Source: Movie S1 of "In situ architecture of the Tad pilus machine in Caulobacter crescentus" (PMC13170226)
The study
The authors use cryo-electron tomography of whole bacterial cells, with averaging and structure prediction, to work out how the Tad pilus machine is built into the cell envelope of Caulobacter crescentus. The standard lab strain makes few pili, so they first looked for strains better suited to imaging.

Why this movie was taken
It is part of the light-microscopy check of one candidate strain, CcHyp, a hyperpiliated strain (bNY30a ΔhfsDAB pilA2 T36C). The major pilin PilA carries an engineered cysteine that reacts with the green dye AF488-maleimide added from outside; excess dye is washed off and cells are placed on an agarose pad. The caption mentions no retraction-blocking PEG5000-maleimide. Left panel: phase contrast (cells dark). Right panel: AF488 fluorescence (green) of what appears to be the same field. The printed clock runs from 00:00 to 01:00, presumably min:s, over 21 frames (about 3 s apart if evenly spaced). A white scale bar is shown in each panel; its length is not stated for the movie.

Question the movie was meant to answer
What do the labelled pili of this strain do over time, if anything?

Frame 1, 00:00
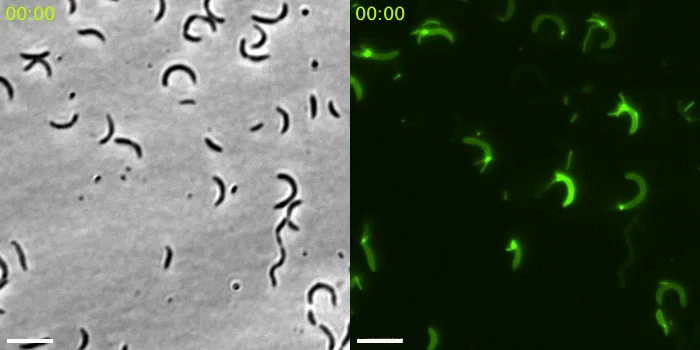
Caulobacter builds Tad pili at one pole, typically the flagellated pole of the swarmer cell. In other work, the ATPase CpaF drives assembly of PilA pilins into a fibre, and the same motor powers retraction (PMC12019362). Swarmers use the pili to sense and grip surfaces before making holdfast, but ΔhfsDAB should prevent holdfast synthesis here. The dye marks exposed PilA cysteines. Without PEG-maleimide to block pilin re-entry, pili should be free to retract, so the test is whether labelled fibres shorten into their poles, grow, or stay put.

At the start, about ten cells carry straight, stiff-looking pili splaying from one bright pole, as on the Y-shaped tuft of the bright cell toward the upper right; the thicker ones are probably bundles. The brightest polar heads reach beyond the cell outline seen in phase, so they are largely pili outside the body. Several curved bodies also glow. In earlier PilA labelling, body signal came from retracted pilins, and mutants that cannot extend or cannot retract pili had dark bodies (PMC11300603), so some retraction probably preceded filming. Other cells are nearly dark, including the large arc and the long wavy cell; in that work only swarmers fluoresced, so these may be at another stage. Short labelled rods lying away from any cell are probably shed pili. One frame cannot show whether the attached pili are moving.

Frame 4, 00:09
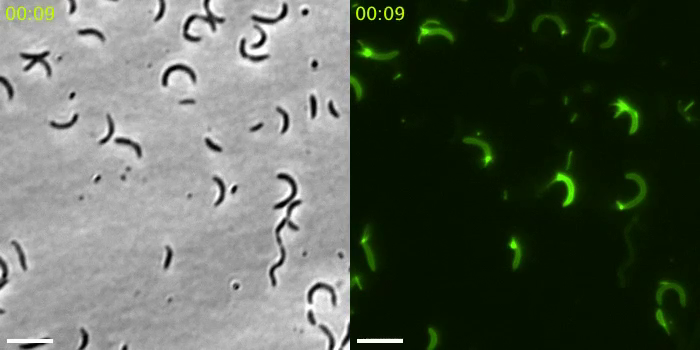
The pili are dynamic: within nine seconds, cells pull some fibres in and push others out at the same pole. The Y-tufted cell withdraws one arm, shorter at 00:03 and lost by 00:06, and shortens the other over the same steps; from 00:06 a new fibre lengthens between them. The upper-left cell extends an oblique pilus from a small nub to roughly twice that length by 00:09, while a neighbouring arm at its pole shortens. The cell just above it draws a pilus almost fully in by 00:09. The mid-field curved cell and the small lower cell withdraw side pili over about six seconds, and a strongly curved cell that showed only a polar spot extends a short pilus by 00:06.

Since excess dye was washed away, the new labelled fibres are probably built from recycled PilA, which supports the earlier idea of a labelled membrane pool. CpaF presumably drives both directions, and neighbouring machines at one pole seem to switch independently. Shed rods keep their length and brightness, so a focus change or bleaching is an unlikely cause. The brightest cell's long, faint pilus barely changes, so not every fibre is active. Cell bodies stay put, so these retractions produce no visible movement.

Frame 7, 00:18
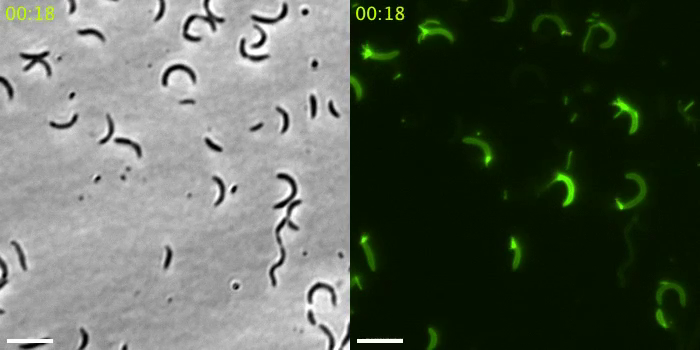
The cells keep cycling their pili, and one pole now goes from retraction to renewed extension. The upper-left cell draws in its oblique pilus, which is clearly shorter by 00:12 and nearly gone by 00:15; at 00:18 a new upright fibre stands out among several short ones at the same pole. The lower-left cell withdraws its broad pilus faster, mostly between 00:09 and 00:12, leaving a bright polar spot. The strongly curved cell does the reverse, lengthening its thin polar pilus step by step through 00:18. A dim cell at the right edge also begins to extend a faint new pilus at about 00:15, and its polar spot dims slightly.

Depolymerised PilA probably re-enters the inner membrane beside the machines and is quickly reused, which would explain why new fibres are already labelled. Whether one machine reversed or neighbouring machines started up cannot be resolved here.

The Y-tufted cell's newly grown leftward fibre reaches full length by about 00:12 and holds near it, beside a side arm that does not change. The brightest cell's faint pilus also persists. These fibres may be paused, bundled or stuck to the pad. Shed rods, with no motor attached, stay the same length.

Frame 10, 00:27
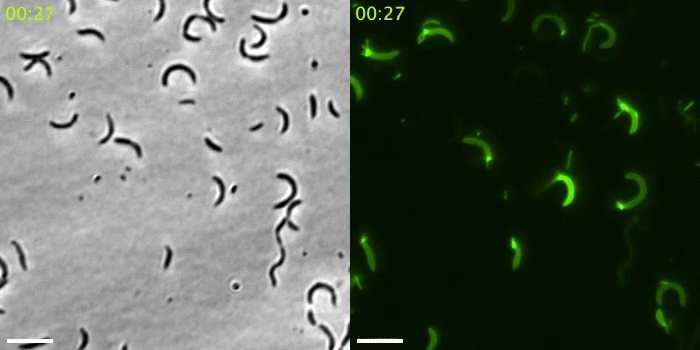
Extension and retraction now run side by side, with different poles going opposite ways. The upper-left cell lengthens its upright pilus until about 00:24 and still holds it at 00:27, while the oblique stub beside it stays short. The mid-field curved cell puts out a thin fibre beyond its bright pole between 00:18 and 00:21, still visible at 00:27. The dim right-edge cell keeps its faint pilus extended.

Other cells retract. The small lower cell shows the shortest complete cycle so far: a side pilus begins by 00:18, is clearest at 00:21 and is gone by 00:24. The strongly curved cell, after holding its thin pilus at full length through 00:21, draws it back toward a stub from 00:24. The Y-tufted cell loses its leftward fibre by 00:27 while two others remain, so single fibres probably retract independently.

This mismatch between cells, and between fibres at one pole, argues for local switching of each machine rather than a shared cue, though what triggers it is not visible. The brightest cell's long pilus still holds.

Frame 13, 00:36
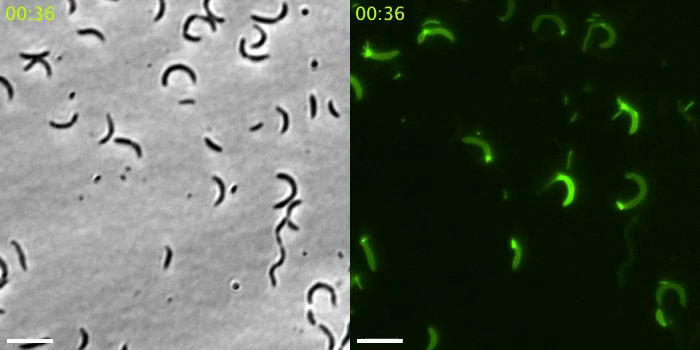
Fewer cells now change quickly, and the clearest event is the mid-field curved cell finishing a pilus cycle. Its thin fibre, out since about 00:21, is shorter at 00:27, shorter again at 00:30 and fully in by 00:33, so withdrawal takes roughly nine seconds instead of one abrupt step. The fibre had appeared within a single three-second interval, so this cell extended faster than it retracted. CpaF presumably extracts PilA back into the inner membrane, and the pole keeps its bright spot, as expected if labelled pilins or very short fibres remain there.

Slower changes run alongside. The upper-left cell begins to shorten its upright pilus by 00:36. The Y-tufted cell does the reverse: its side arm, steady until about 00:30, now starts to lengthen. The outer part of the brightest cell's long pilus begins to fade, which could be slow retraction or that part lifting out of focus; shed rods and dim cell bodies do not fade to match. The right-edge cell keeps its faint pilus. Machines thus work at very different paces, or some fibres are held back by the pad or by neighbours; the movie cannot separate those options.

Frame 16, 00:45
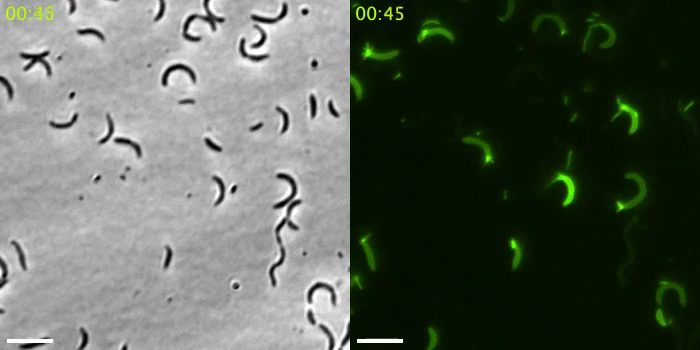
The cells have not stopped cycling: they are making short pili at poles that had just retracted. The mid-field curved cell shows a faint side projection by 00:39 and two tiny splayed fibres at its pole by 00:45. Its machinery therefore stayed competent after the full withdrawal, and the splay suggests that more than one machine is active there. The strongly curved cell gains a second short projection by 00:42, opposite its existing spur, and it is longest at 00:45. The lower-left cell, which emptied its pole early on, has grown a thin oblique pilus by 00:45.

These new fibres are dimmer than the long-lived arms. They may be single pili beside bundles, or may mix labelled PilA with unlabelled pilins from the membrane pool; brightness alone cannot decide.

The slower fibres move too. The Y-tufted cell's side arm is about a quarter longer than at 00:27, so it is extending slowly, not stalled. The brightest cell's long pilus goes on losing signal from its outer part, while the upper-left cell's upright pilus keeps shortening. Bodies remain in place, giving no sign of pilus-driven movement.

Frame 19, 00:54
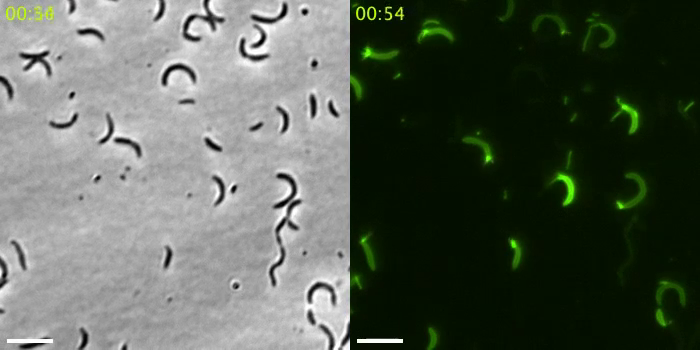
Several cells take back recent pili. The strongly curved cell loses its new second projection by 00:48, so that fibre was out for only about six seconds, while the older short spur on the other side of the pole stays through 00:54. Probably CpaF-driven retraction returned the PilA to the inner membrane, making this another short excursion instead of a fibre that kept growing.

The mid-field curved cell runs its two splayed pili differently: one lengthens until 00:48 and has shortened again by 00:54, while its neighbour keeps the same short length. The upper-left cell's upright pilus, still a spike at 00:51, is mostly withdrawn by 00:54. The dim right-edge cell starts to pull back the long faint pilus it had held for about half a minute. The lower-left cell keeps its oblique pilus out.

The brightest cell's long pilus has now lost its outer half, leaving the part nearest the pole and a faint speck at the former tip. Slow retraction would explain this, with a fragment perhaps left on the pad, though the outer part may also have left focus. The Y-tufted cell's side arm persists, so lifetimes range from seconds to most of a minute.

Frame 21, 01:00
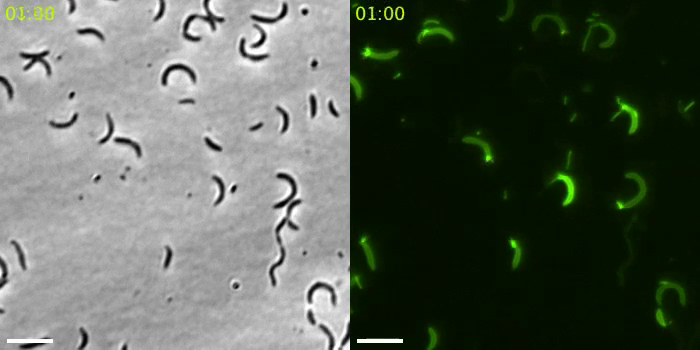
The cells are still retracting pili as the movie ends. The lower-left cell's oblique pilus, full length at 00:54, is shorter at 00:57 and reduced to a compact bright pole at 01:00. This is the cell that withdrew a broad pilus early on, so its pole has rebuilt and taken back a fibre within the minute. The dim right-edge cell also withdraws the rest of its faint pilus by 01:00, closing a cycle of about 45 seconds. The mid-field curved cell draws the second of its splayed pili into the pole, while the side spur remains.

The Y-tufted cell's side arm, the inner part of the brightest cell's long pilus and the shed rods remain. Over the minute, then, labelled pili in this strain extend and retract repeatedly, probably by CpaF-driven recycling of PilA, and some do so within seconds while others take tens of seconds. Hyperpiliation here therefore does not require a general loss of retraction, though the movie cannot say what raises pilus number.

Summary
Caulobacter builds Tad pili from PilA at one cell pole. In other work, the CpaF motor drives both assembly and retraction (PMC12019362), and retracted pilins label the cell body (PMC11300603). Here about ten cells start with labelled pili fanning from one bright pole, and several cell bodies also glow, consistent with earlier pilin return.

By 00:06 the Y-tufted cell had lost one arm and begun a new fibre, which was gone again by 00:27. The upper-left cell extended an oblique pilus until 00:09, withdrew most of it by 00:15, grew an upright one until 00:24 and shortened that slowly until 00:54. The mid-field curved cell put a thin fibre out by 00:21, drew it in between about 00:24 and 00:33, and showed two short pili at 00:45, one of which was gone by 01:00. The strongly curved cell extended a pilus until 00:18–00:21 and shortened it, then made a second that lasted about six seconds. A dim right-edge cell extended a faint pilus from about 00:15 and had withdrawn it by 01:00. The Y-tufted cell's side arm lengthened slowly, and the brightest cell's long pilus lost its outer half late on. Shed rods kept their length, and cell bodies stayed put.

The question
The labelled pili of this strain are dynamic: cells extend and retract them repeatedly at the same pole, some within seconds and others over tens of seconds. The movie answers this clearly in quality, but only partly in detail. The best evidence is 00:00–00:24 (upper-left cell), 00:18–00:33 (mid-field cell), 00:42–00:48 (strongly curved cell) and 00:42–01:00 (lower-left cell). Shed rods of constant length, which lost only about 5–9% of their brightness, argue against focus or bleaching as the main cause. Three-second sampling may miss fast cycles, overlapping fibres hide individual machines, and unlabelled pili are invisible. CpaF's role is inferred, and retraction force was not tested.

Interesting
1. Fibres at similar poles work at very different paces. The lower-left cell withdrew most of a pilus in three seconds and the mid-field cell took about nine, while the brightest cell's outer pilus faded over roughly thirty and the Y-tufted cell's side arm grew by only about a quarter. Bundling, pad contact or motor state could explain this; the spread is fairly certain, its cause is not, and the brightest cell's fibre may have left focus. Low-adhesion chambers, faster imaging and labelled CpaF could separate these.

2. Exposed pili seem sparser and shorter late than early, despite continued cycling. Adhesion to the pad, light damage or dilution of labelled PilA could contribute; bleaching is small. My confidence is low to moderate, because not every pilus was counted. Pilus length and number could be compared across light doses, with relabelling at the end.

3. Cells differ greatly in body label: the large arc and long wavy cell stay nearly dark. In earlier work only swarmer cells fluoresced, while stalked and predivisional cells did not (PMC11300603), so these may be at another stage or abnormal, or may hold less PilA. The difference is clear, its cause a guess. Synchronised cells, a PilA expression reporter and a cysteine-free control would test it.

